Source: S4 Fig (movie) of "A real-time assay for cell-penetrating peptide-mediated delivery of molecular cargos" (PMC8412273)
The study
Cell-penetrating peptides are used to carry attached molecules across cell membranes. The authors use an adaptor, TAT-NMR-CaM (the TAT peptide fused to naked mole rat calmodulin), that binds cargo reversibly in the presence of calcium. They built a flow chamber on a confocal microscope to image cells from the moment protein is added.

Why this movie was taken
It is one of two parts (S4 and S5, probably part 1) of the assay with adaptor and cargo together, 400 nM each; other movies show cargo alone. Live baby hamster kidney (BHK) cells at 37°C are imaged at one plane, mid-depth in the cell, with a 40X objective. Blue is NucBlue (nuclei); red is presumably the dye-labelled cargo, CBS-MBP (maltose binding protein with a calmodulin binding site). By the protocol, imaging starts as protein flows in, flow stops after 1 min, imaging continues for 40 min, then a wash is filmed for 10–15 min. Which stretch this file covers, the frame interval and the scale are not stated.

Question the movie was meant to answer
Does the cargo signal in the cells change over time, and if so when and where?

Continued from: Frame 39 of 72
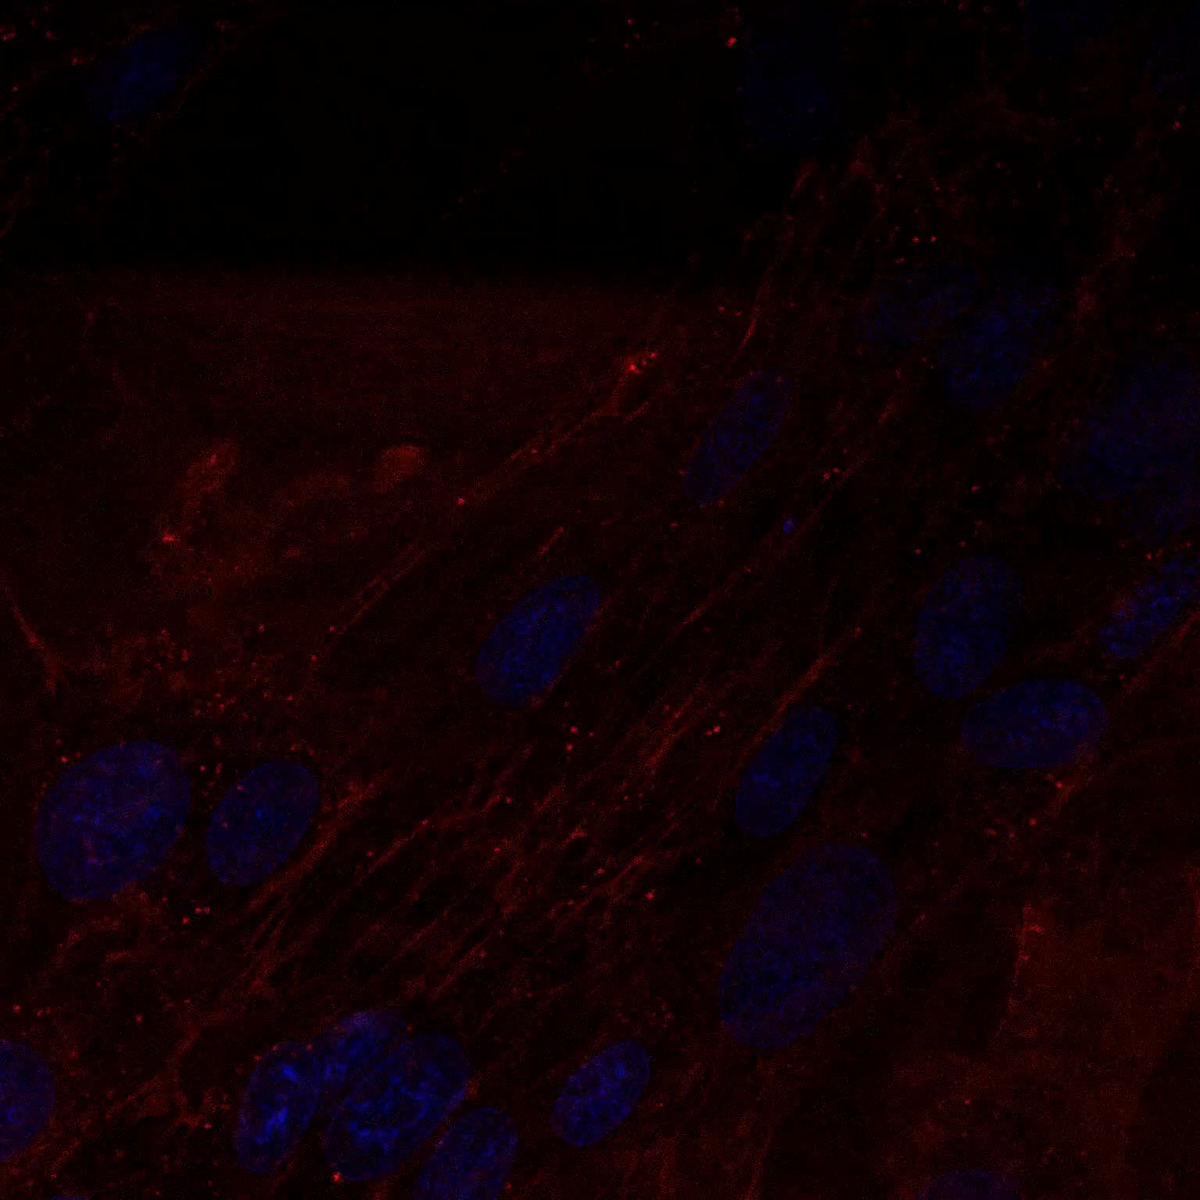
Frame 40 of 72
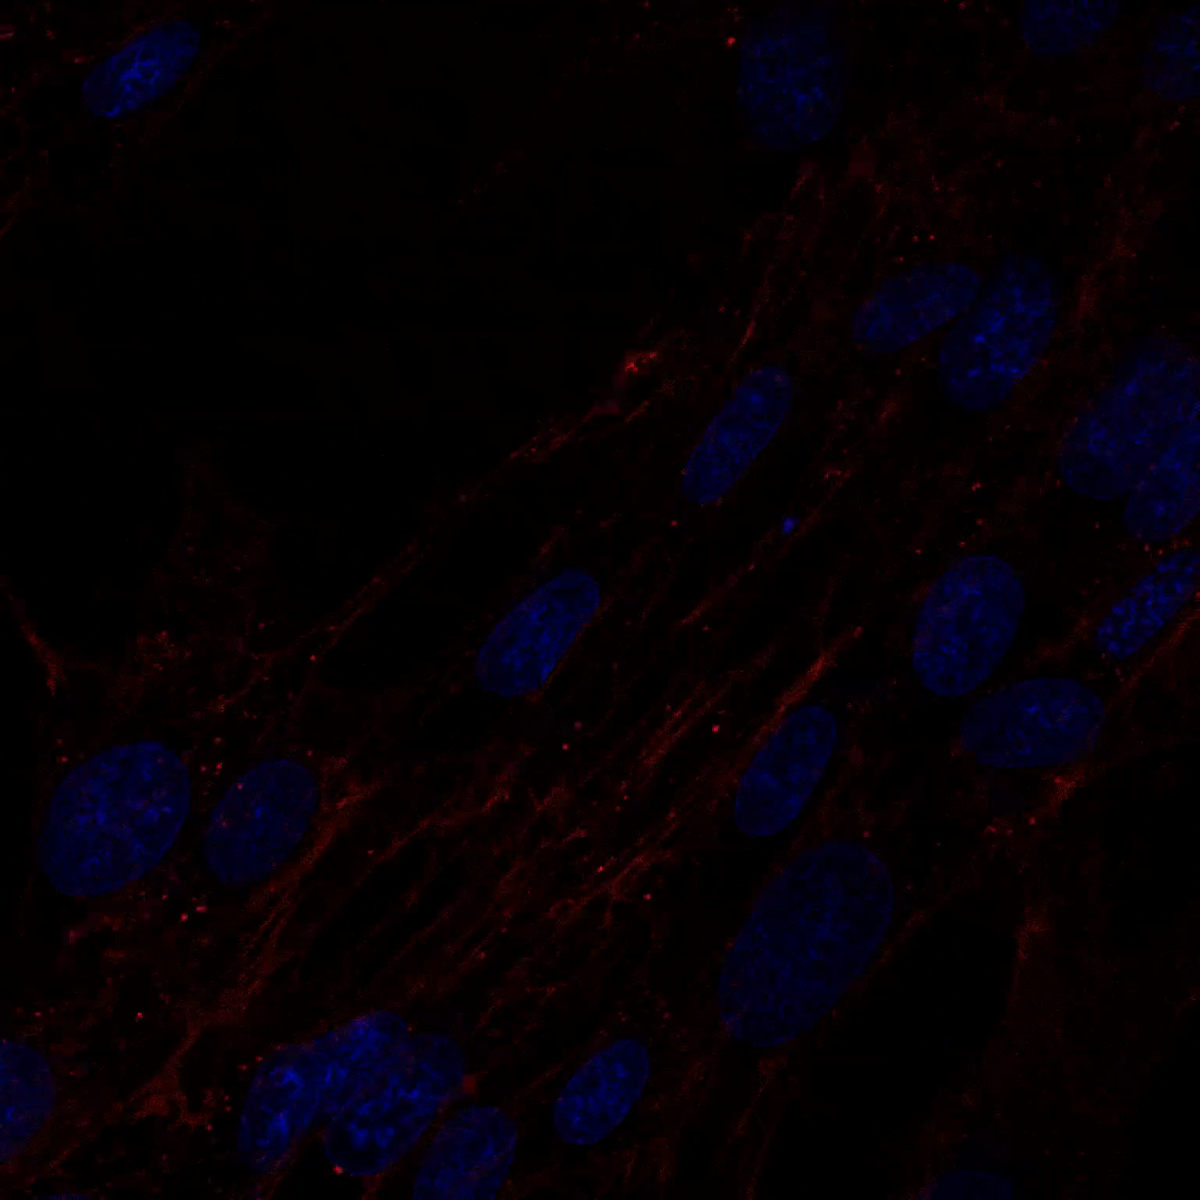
The cells retain their cargo as the haze disappears again within one frame, leaving clean, dark medium. Both cell-free gaps are now much darker than the sheet and well below their level at the start of the movie, so free labelled protein has been largely removed. Streaks and puncta remain bright against this background. Nuclei fall to about the level of the cleared medium, so no cargo is visibly held inside them. NucBlue recovers strongly in the upper nuclei and their chromatin sharpens, so the section has probably returned to nuclear height. Several puncta near the central nucleus fade, as existing vesicles or surface spots would on leaving the plane.

The left-hand cells extend a thin, tapering process into the gap, visible as a faint speckled sheet. It accounts for part of frame 39's ragged patches; the separate rounded patch is gone and may have been an aggregate or a deposit at another height.

A plane dipping toward the coverslip could have shown cargo adsorbed to bare glass at frame 39, although a change in stray light or detection remains possible.

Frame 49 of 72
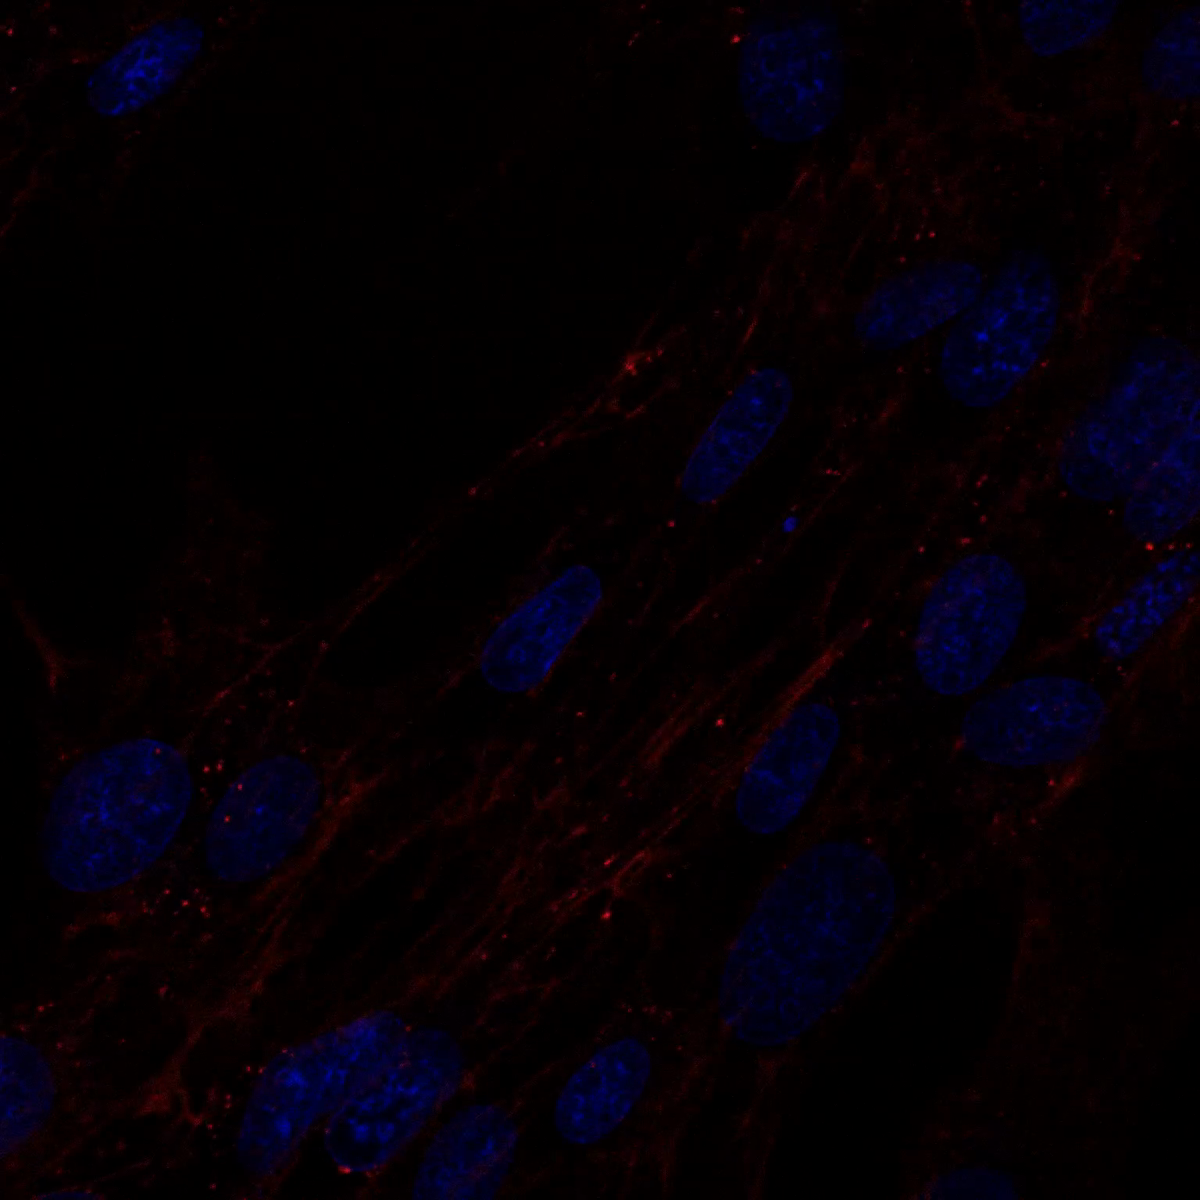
The cells now sit through a quiet stretch in cleared medium and hold on to their cargo. The haze does not return, the gaps darken a little further, and the fine streak and punctum pattern keeps its strength, so rinsing away free protein does not strip what the cells have bound or taken in. Nuclei stay as dark as the medium and cytoplasm gains no diffuse signal, so cytosolic release is still not seen.

One local change lasts longer than flicker: a short row of puncta beside the speckled nucleus at the right edge, modest at first, becomes perhaps a third brighter by frames 47–48 and is still raised at frame 49. Endosomes carrying cargo may be gathering or fusing there, but loaded vesicles moving into the plane would look the same, and one site cannot show a change in the sheet. Below the left-hand paired nuclei, the brightest spots give way to a looser group of small ones, as expected of vesicles being redistributed.

The central elongated nucleus narrows, its sampled area falling by about a tenth, probably as its cell shifts or is squeezed, or as the plane moves through it. The thin process in the left gap persists.

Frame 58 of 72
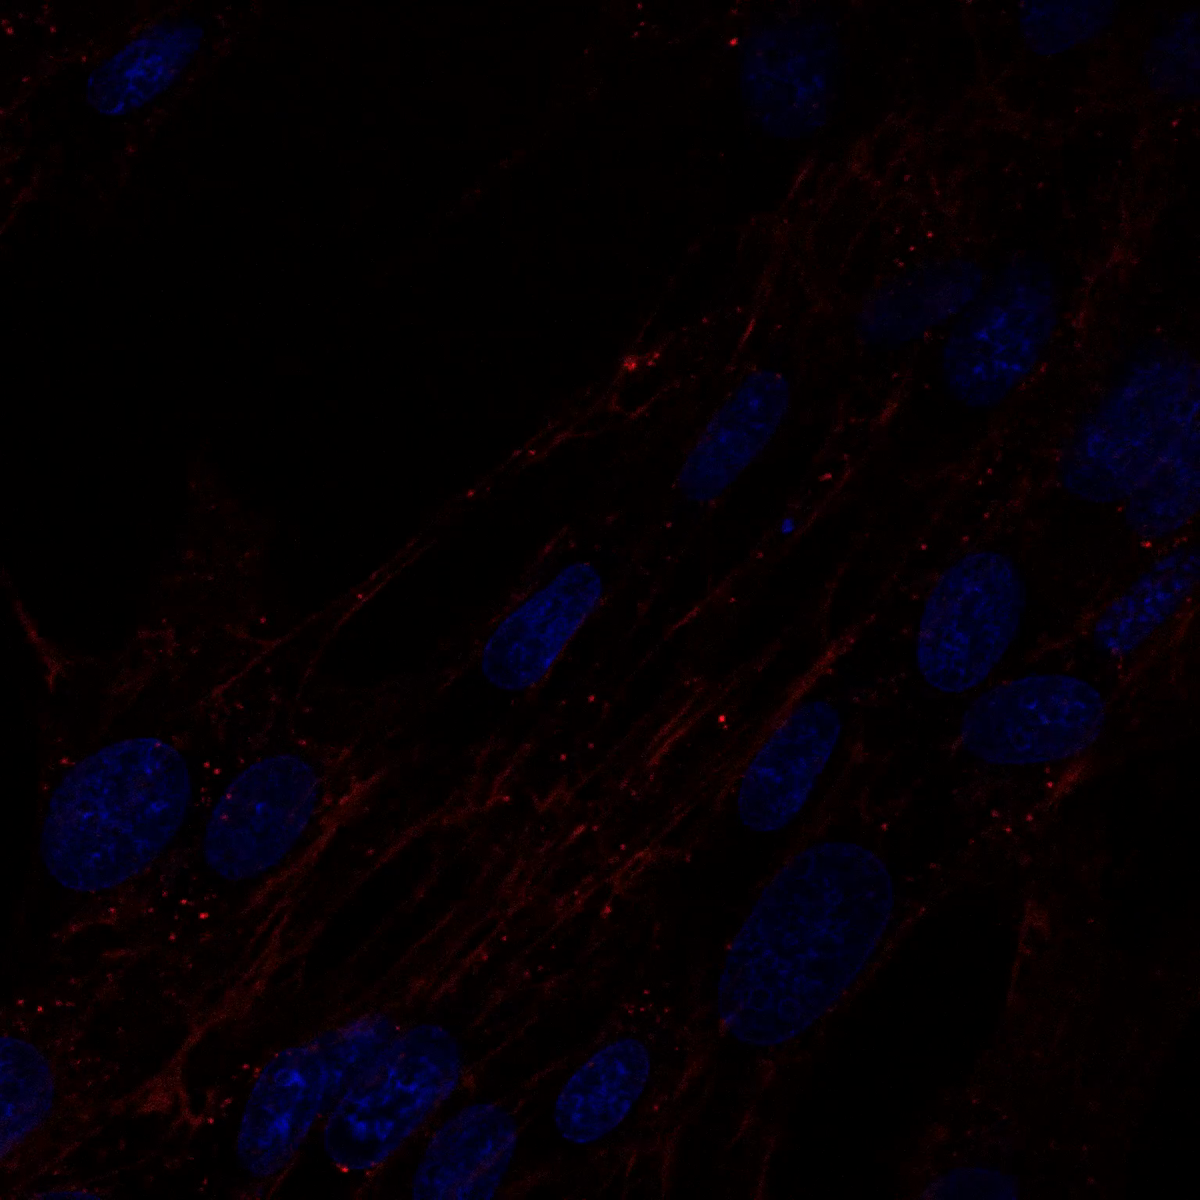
The cells continue to hold their cargo in cleared medium: streaks and puncta keep their strength, while cytoplasm and nuclei gain no diffuse signal, so there is again no sign of release into the cytosol.

The section probably sinks or tilts relative to the sheet. NucBlue drops abruptly at frame 52 in the top and upper-right nuclei, by about half in the highest, recovers for a few frames and then falls again, while most central and left nuclei change little, which argues against uniform bleaching. One nucleus in the overlapping lower-left group also loses its upper part, so these nuclei probably lie at different heights. The border streaks stay sharp beside the dimmed nuclei, fitting a location nearer the cells' base, perhaps cargo bound at adhesions or matrix.

Puncta continue to rearrange, and one spot beside the central lower nucleus holds its place, as a tethered vesicle or attached particle would.

The row of puncta by the right-edge nucleus falls back to its earlier brightness from frame 52, just as the plane moves, so passage through the section is likelier than lasting accumulation of endosomes.

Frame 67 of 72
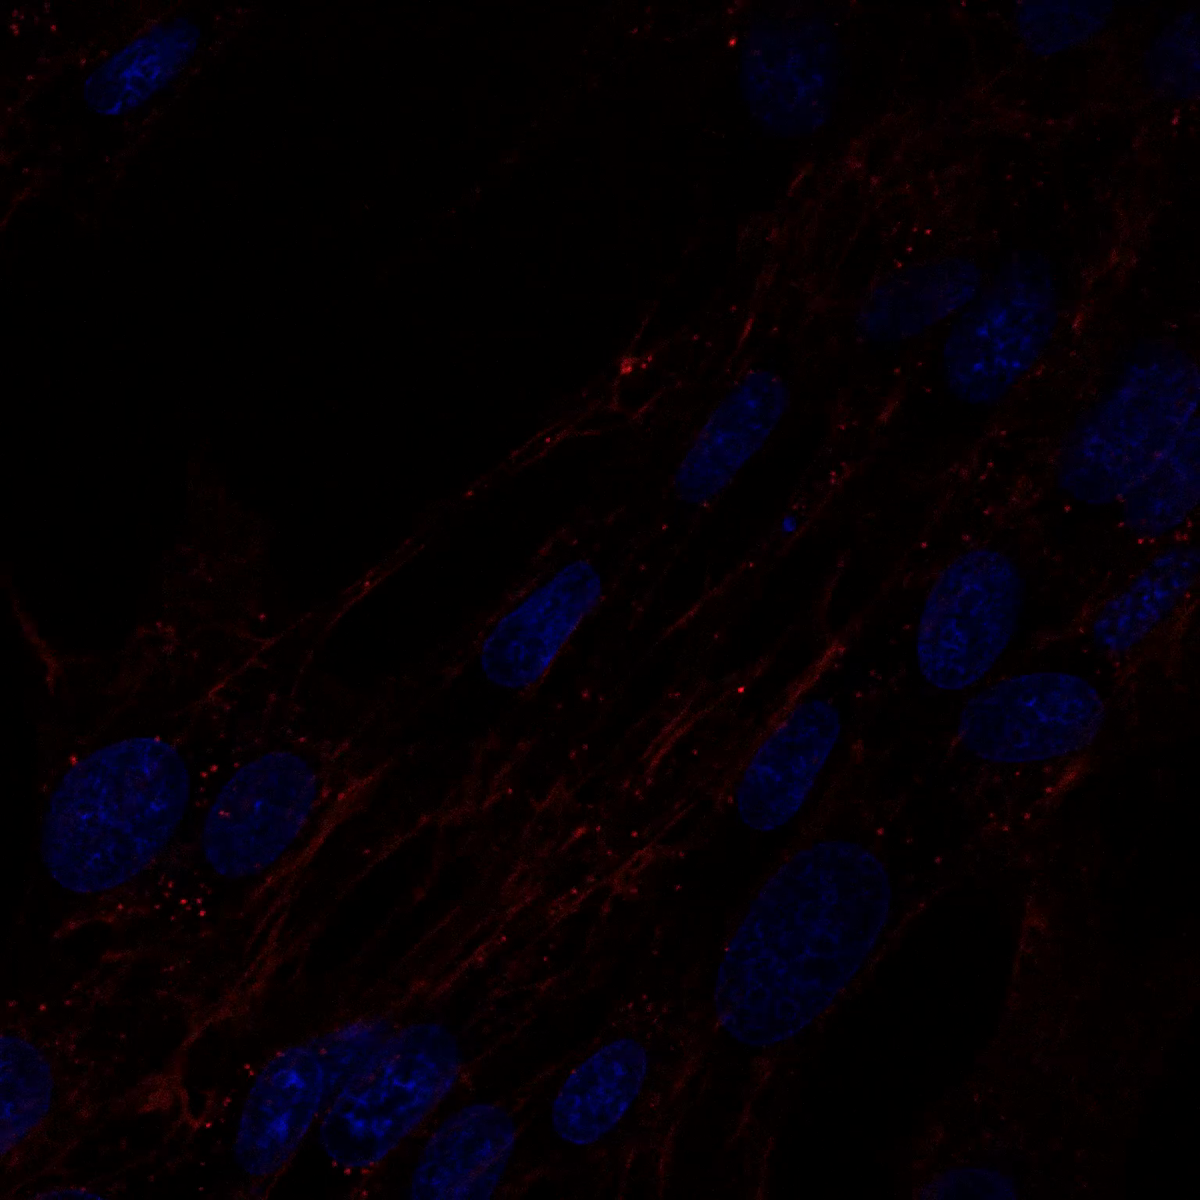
The cells are moving at least one bright punctum, while the cargo pattern as a whole persists without any diffuse fill of cytoplasm or nuclei. The spot beside the central lower nucleus creeps along the cell's long axis, parallel to the nearby streak, over roughly a quarter of that nucleus's length. It starts slowly, moves fastest around frames 61–64, then nearly stops, while the nucleus hardly shifts. An endosome or lysosome carrying cargo and pulled intermittently along microtubules would do this, although a surface particle dragged by membrane or cortical flow could too.

Puncta among the right-hand nuclei come and go from frame to frame without a steady rise, and the row by the right-edge nucleus does not regain its earlier peak. Below the left-hand pair, brighter spots again give way to a looser cluster. Vesicles crossing the plane explain these changes better than fresh uptake, which is not expected once free cargo has been rinsed away.

Correction: I described the moving spot as holding its place at frame 58, so it is not permanently tethered.

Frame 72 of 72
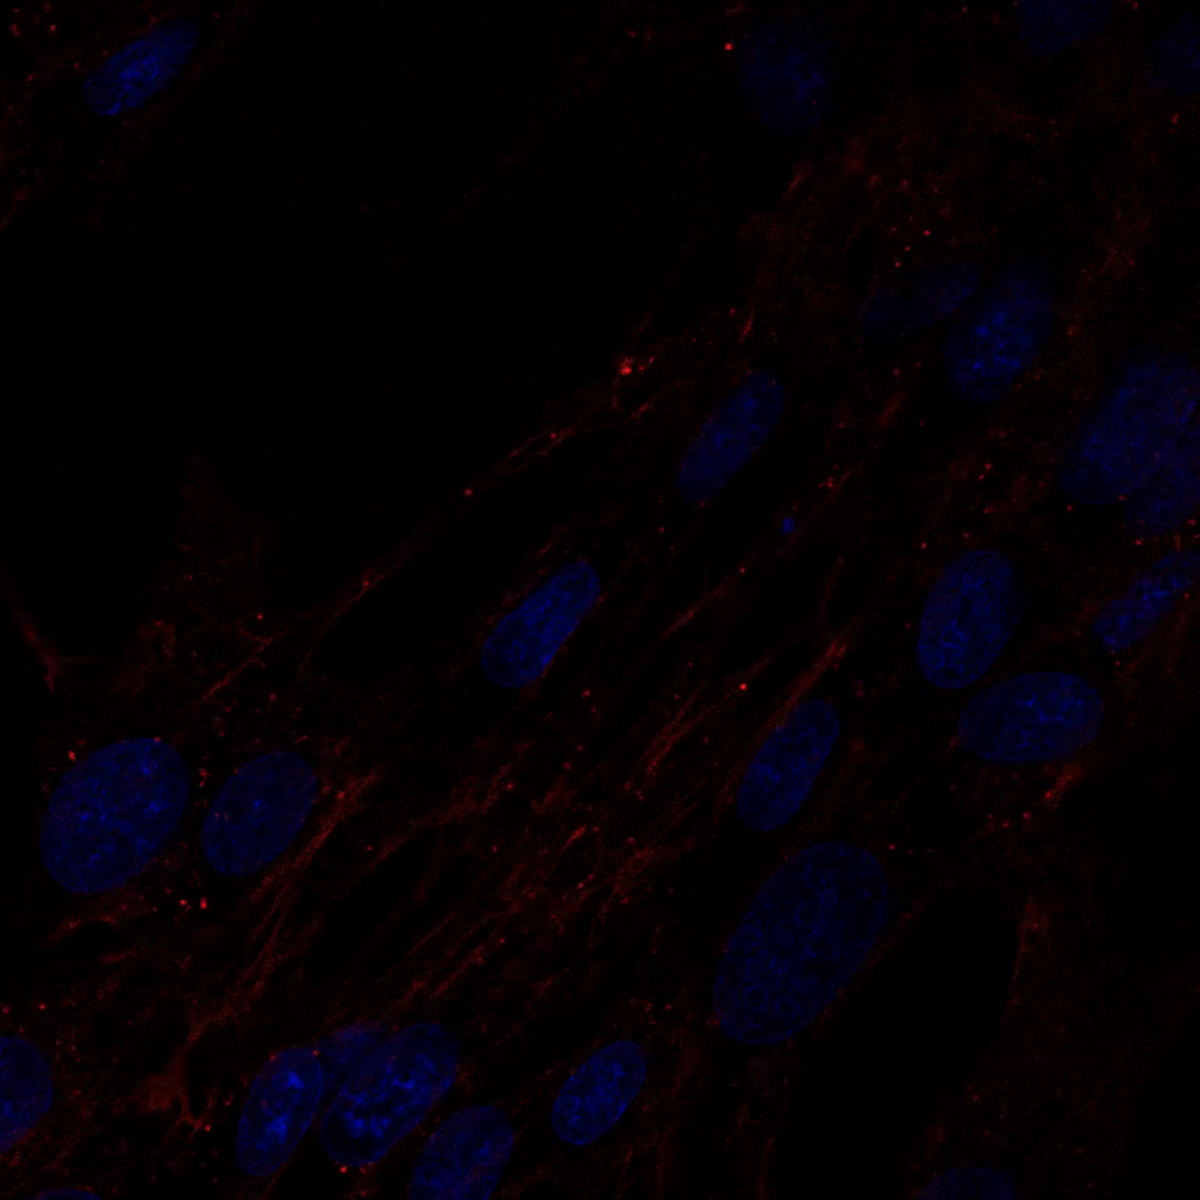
The cells end this stretch still carrying cargo in streaks and puncta, while the medium in the gaps stays dark and nuclei stay as dark as the medium. The spot beside the central lower nucleus, which had crept along the cell axis, now barely moves. A pause like this fits an endosome or lysosome on stop-and-go microtubule transport, but also a surface particle that has stopped being dragged.

Below the left-hand paired nuclei, the loose cluster gives way to two or three brighter spots. Vesicles may have gathered, or others may have left the thin section. Puncta among the right-hand nuclei persist without clearly increasing. Border streaks keep their layout, as stably bound cargo would.

Over the whole movie, the free labelled medium falls to about a third of its starting level, but the contrast of streaks and puncta falls by less than a tenth from its level before the haze. Cargo loaded during the earlier incubation is therefore largely retained through what is probably the wash. The sudden hazes were not uptake. How much of the retained cargo is inside cells rather than bound outside is not shown.

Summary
The adaptor is designed to bring CBS-MBP to the cell surface through TAT's positive charge, be endocytosed, and release its cargo as calcium leaves early endosomes [PMC9720253]. The companion movie S5 shows the same BHK cells gaining cargo from zero, and ends in almost exactly the state where this movie begins. This movie is therefore probably the second part, the wash. If S5's 297 frames span the 40-minute incubation, one frame is about 8 s and this file about 10 min; the file itself states no times.

In frames 1–14 the cells carry cargo on border streaks and in perinuclear puncta, in faintly labelled medium. At frame 15 a haze rises over cells and gaps, fluctuates, and collapses at frame 21. It returns weakly at frame 26, mostly drops at 38, flashes back at 39 and is gone at 40. It is far brighter than the labelled medium and lies over nuclei much as over cytoplasm, so stray, reflected or out-of-section light is likelier than free cargo. A clump, probably aggregated protein or debris, creeps over the sheet in frames 27–35 and is then lost. From frame 40 to 72 the medium is clearly darker than at the start, streaks and puncta persist, and one punctum creeps along its cell's axis. Nuclei keep interphase-like chromatin.

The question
Within this movie the cells' cargo changes little; it is mainly retained. The gaps fall to about a third of their starting level, whereas the contrast of streaks and puncta falls by less than a tenth from its level before the haze. The rise in cargo happened earlier, in S5: streaks appeared first, and puncta became numerous later, many beside nuclei. The cargo-alone control stays almost free of streaks and gains mainly drifting aggregates, so the adaptor is needed for this cell-associated signal. Puncta near nuclei support uptake into vesicles, but cargo on streaks may be bound outside. Nuclei end no brighter than the medium, and no diffuse cytosolic gain appears, so release into the cytosol is not shown. The sudden hazes (frames 15–21, 26–39) are not uptake. One moving focal plane, coarse compression and no endosome marker or surface quench limit the answer.

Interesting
First, the streaks survive the wash and stay sharp when the upper nuclei dim (frames 39, 58). They may be cargo bound to heparan sulfate in matrix or at adhesions near the cells' base; removing heparan sulfate cuts TAT-particle uptake in other cells [PMC5335923]. Confidence is high that they persist and that the signal is delivered protein, low on the structure. Heparinase, a heparin rinse, z-stacks, and fibronectin or paxillin staining would test this.

Second, a punctum beside the central lower nucleus moves along the cell axis, fastest around frames 61–64, then nearly stops by frame 72. It could be an endosome or lysosome on microtubules, or a dragged surface particle. Confidence in the movement is good, in the mechanism moderate. Test with LysoTracker or Rab markers, nocodazole and surface quenching.

Third, the haze starts and stops abruptly, sometimes partway through a scan, shows concentric bands and has dark particles crossing it. Light admitted or reflected while the chamber was handled would explain this, and fluorescent wash fluid might. Confidence is good that it is not cargo at the incubation concentration, low on the source. Repeating the wash on unlabelled cells, with the cargo laser off and on, would tell.

